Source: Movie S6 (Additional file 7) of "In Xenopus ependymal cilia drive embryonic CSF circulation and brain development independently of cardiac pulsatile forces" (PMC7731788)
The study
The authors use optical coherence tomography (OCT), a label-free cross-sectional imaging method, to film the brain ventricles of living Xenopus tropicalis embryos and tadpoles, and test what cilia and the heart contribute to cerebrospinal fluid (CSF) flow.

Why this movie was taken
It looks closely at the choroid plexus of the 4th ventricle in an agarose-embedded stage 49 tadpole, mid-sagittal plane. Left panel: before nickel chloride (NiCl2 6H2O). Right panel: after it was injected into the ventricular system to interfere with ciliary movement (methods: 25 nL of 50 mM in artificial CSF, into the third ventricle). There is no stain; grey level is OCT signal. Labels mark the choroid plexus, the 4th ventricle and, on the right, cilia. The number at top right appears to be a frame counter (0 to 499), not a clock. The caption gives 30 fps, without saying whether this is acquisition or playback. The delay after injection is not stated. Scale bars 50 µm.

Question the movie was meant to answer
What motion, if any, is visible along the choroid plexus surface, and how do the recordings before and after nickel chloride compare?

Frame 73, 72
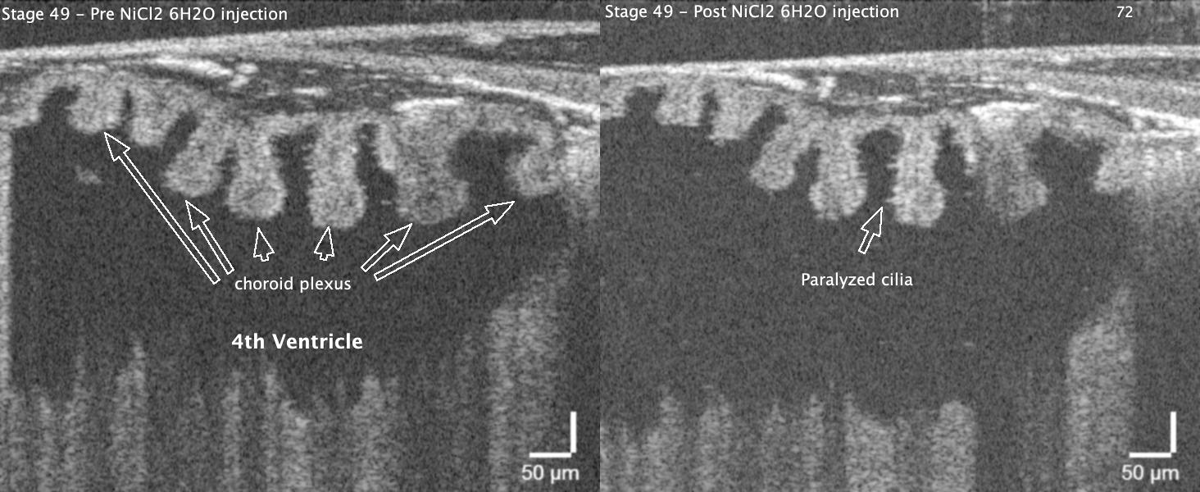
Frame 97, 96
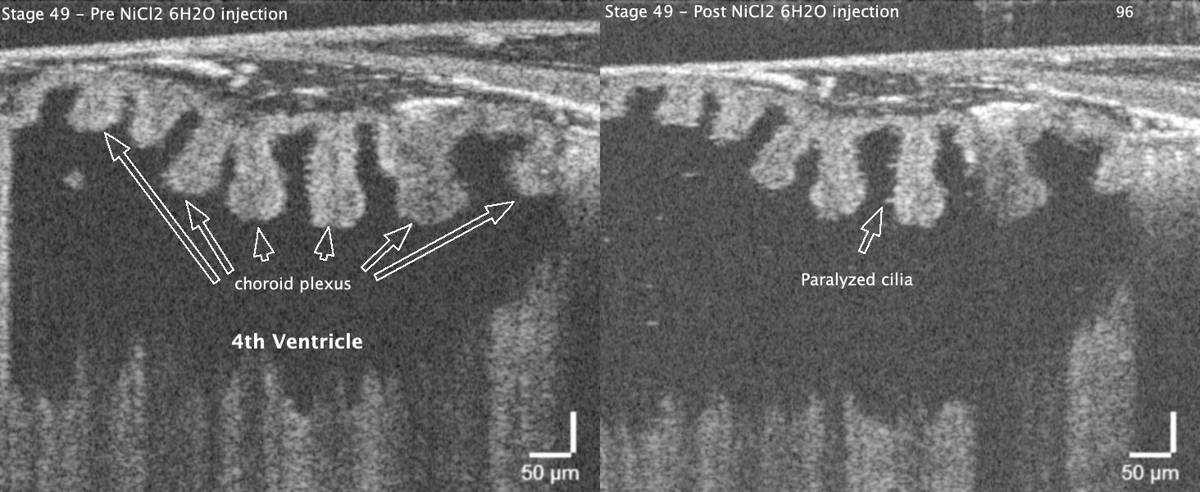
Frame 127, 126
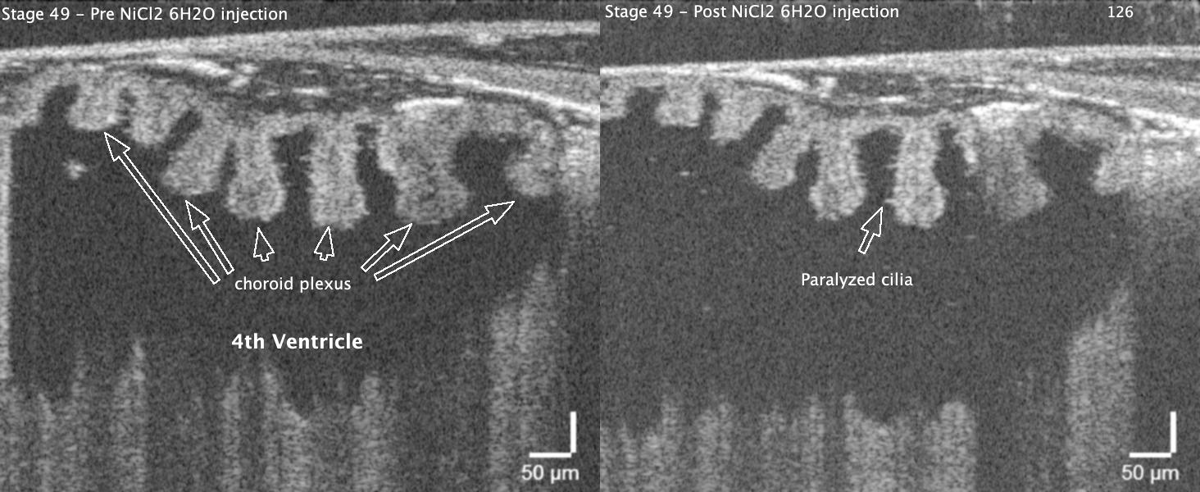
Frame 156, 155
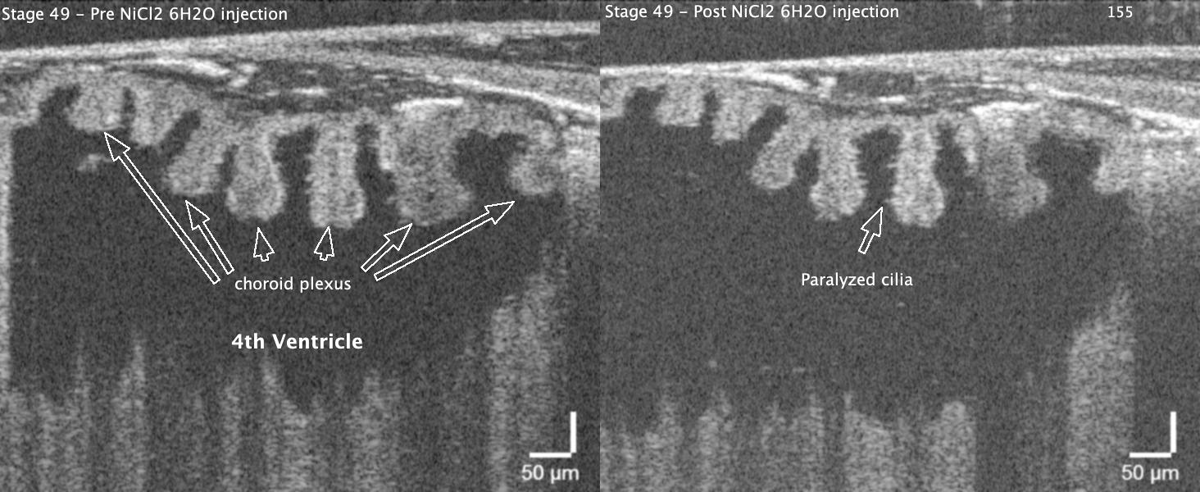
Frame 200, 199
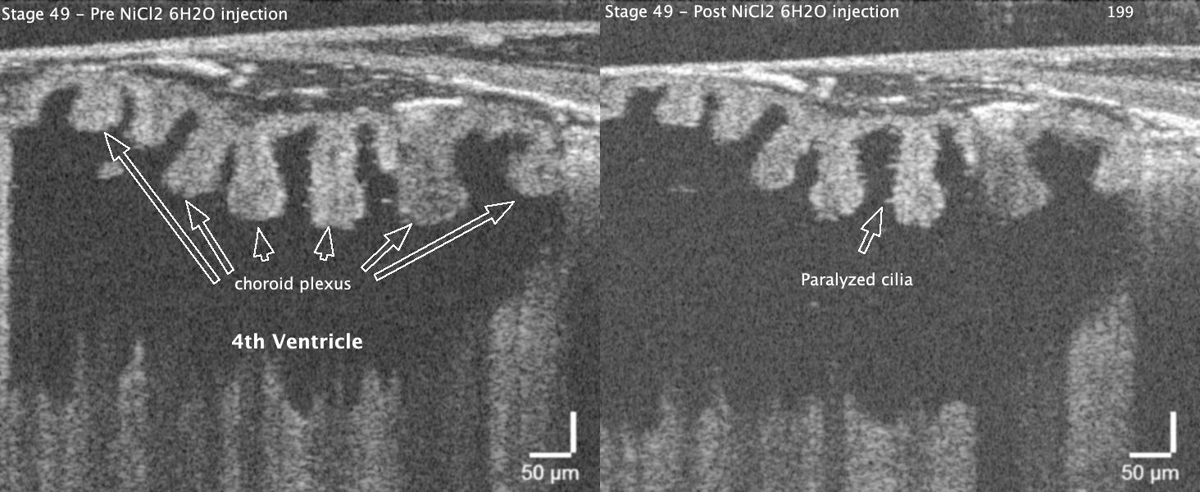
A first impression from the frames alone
The eddy may be a shear cell between a cilia-driven wall flow and a bulk stream that survives nickel. Seen: the clump moves toward the central folds on the fold side and outward on the side away from the folds. After nickel, particles move outward at nearly all depths, slower just beneath the folds. The lower limb of the eddy therefore runs the same way as the drift after nickel; only the inward limb next to the folds is missing. Inference: nickel may have removed a wall-driven counterflow while an outward bulk stream continued, rather than reversing the whole flow. This would explain the local loss of turning and the remaining one-way drift together.

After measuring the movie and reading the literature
Leftover fluid drift after nickel, origin unsettled
In one tadpole, brain fluid still drifted forward after nickel stopped the visible cilia, and movies of other tadpoles suggest, but do not prove, that this is a slowed remnant of the normal circulation rather than a separate stream that nickel leaves alone.

What failed first. The reader's idea needs a depth profile at one site before and after nickel. S6 cannot give it: before nickel there is one clump and no deep tracer. Everything about deep untreated flow comes from other tadpoles.

What is seen. One clump turns in front of the first folds, with three posterior passes on the fold side and three anterior passes on the deep side, the last incomplete. After nickel, 21 of 22 moving particles go anteriorly, more slowly beneath the anterior folds (median 14 µm/s, n=4) than deeper (about 19-33 µm/s, one to four tracks per depth band). The reader described this correctly.

What the other movies say. In 4 of 4 untreated whole-ventricle recordings the dorsal 4th-ventricle CSF moves anteriorly and the deep CSF posteriorly. The fast anterior flow lies directly under the plexus, so the outward flow is not a bulk stream opposed to the plexus. At the anterior corner, S5 alone shows an added posterior layer under the roof. It fits the border between the published flow fields 4 and 5, and supports the reader's local shear.

Where the drift after nickel comes from is unsettled. S11 keeps a two-way loop in 12 of 12 columns, with matching dorsal speeds, so a slowed loop is my preferred reading, at about 50%. Two measurements oppose it. In S6, 7 of 8 tracks below 55% of the depth still go anteriorly, whereas S11 reverses at 56-58%. In S7, dense beads are almost still after nickel (0.5 µm/s). A separate stream, an injection transient or return outside the plane remain possible.

Paper and literature. Fig 3e, the figure of this experiment, plots cilia motion only. The text reports lack of CSF movement after nickel, citing S7; I found no mention of the S6 drift in the passages read. The nearest paper, PMC6470164, has the two eddies and a flow field 5 that persists in foxj1 morphants. What may be new is persistence after acute nickel.

A lead. In one nickel and one vanadate tadpole, roof flow fell more than floor flow in 10-12 of 11-12 columns at each time point. Cause is untested. With nickel the floor did not recover after washing, and unequal drug access would look the same. Filming floor cilia with dense beads in several tadpoles, at fixed delays, would decide.

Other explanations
1. Separate stream not affected by nickel (secretion or leak through the injection site): ~20%. For: 21 of 22 S6 tracks anterior, through most of the depth, which a closed in-plane loop does not predict. Against: no such stream in S7; two-way flow in S11.
2. Transient left by the injection: ~15%. For: delay not stated. Against: no decay over 16 s in the centre (bin medians -0.64, -0.52, -0.54, -0.77, -0.86 px/frame, n=1, 1, 3, 4, 1), too short and sparse to exclude it; S11 residual similar at 5 and 20 min.
3. Return flow outside the plane or plane shift between panels: ~15% as the main reason that the drift looks one-way; can coexist with (B). Panels differ in tilt.
4. Display or frame artefact: <1%.

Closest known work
Nearest: PMC6470164 (opened, passages). Same: flow fields 4 (clockwise, dorsal, behind the cerebellum) and 5 (counterclockwise); flow field 5 "diminished but not lost" in foxj1 morphants, with plexus secretion suggested. Differs: genetic loss, about stage 45, no depth profile after a drug in the passages read.
PMC3350447 (opened): 4th-ventricle beads go anterior dorsally and posterior ventrally, stages 47-49; drug comparison not found in passages read.
PMC3848805 (opened): cilia on plexus, floor plate and rhombomere boundaries; foxj1 loss impairs flow.
PMC7731788: source paper.
Left as possibly new: residual flow after acute nickel, and its unequal loss at roof and floor.

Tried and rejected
Depth profile in S6 before nickel: impossible, no deep tracers. S7 before nickel as a same-site profile: mixed. Anterior flow beneath several folds (-86 to -99 µm/s) but +13 to +24 µm/s in one column (x130-190, y140-220, correlation 0.40-0.49) and many near-zero values; 61% of 126 windows below the folds are anterior; fast motion decorrelates at 30 fps, so it neither confirms nor excludes a reversal. First S11 near-floor values of 138-154 µm/s had correlation 0.08-0.16; replaced by 49-62. Recovery after washing as support for the floor reading: S11 midbrain recovers to 63-77 from 71-94 µm/s while 4th-ventricle flow does not (dorsal 8% kept, floor falling to 42%); in S10 floor recovers to 81%, dorsal to 14%. The nickel floor therefore kept falling rather than recovering, which does not fit simple floor resistance. Repeated frames in S10/S11: none.

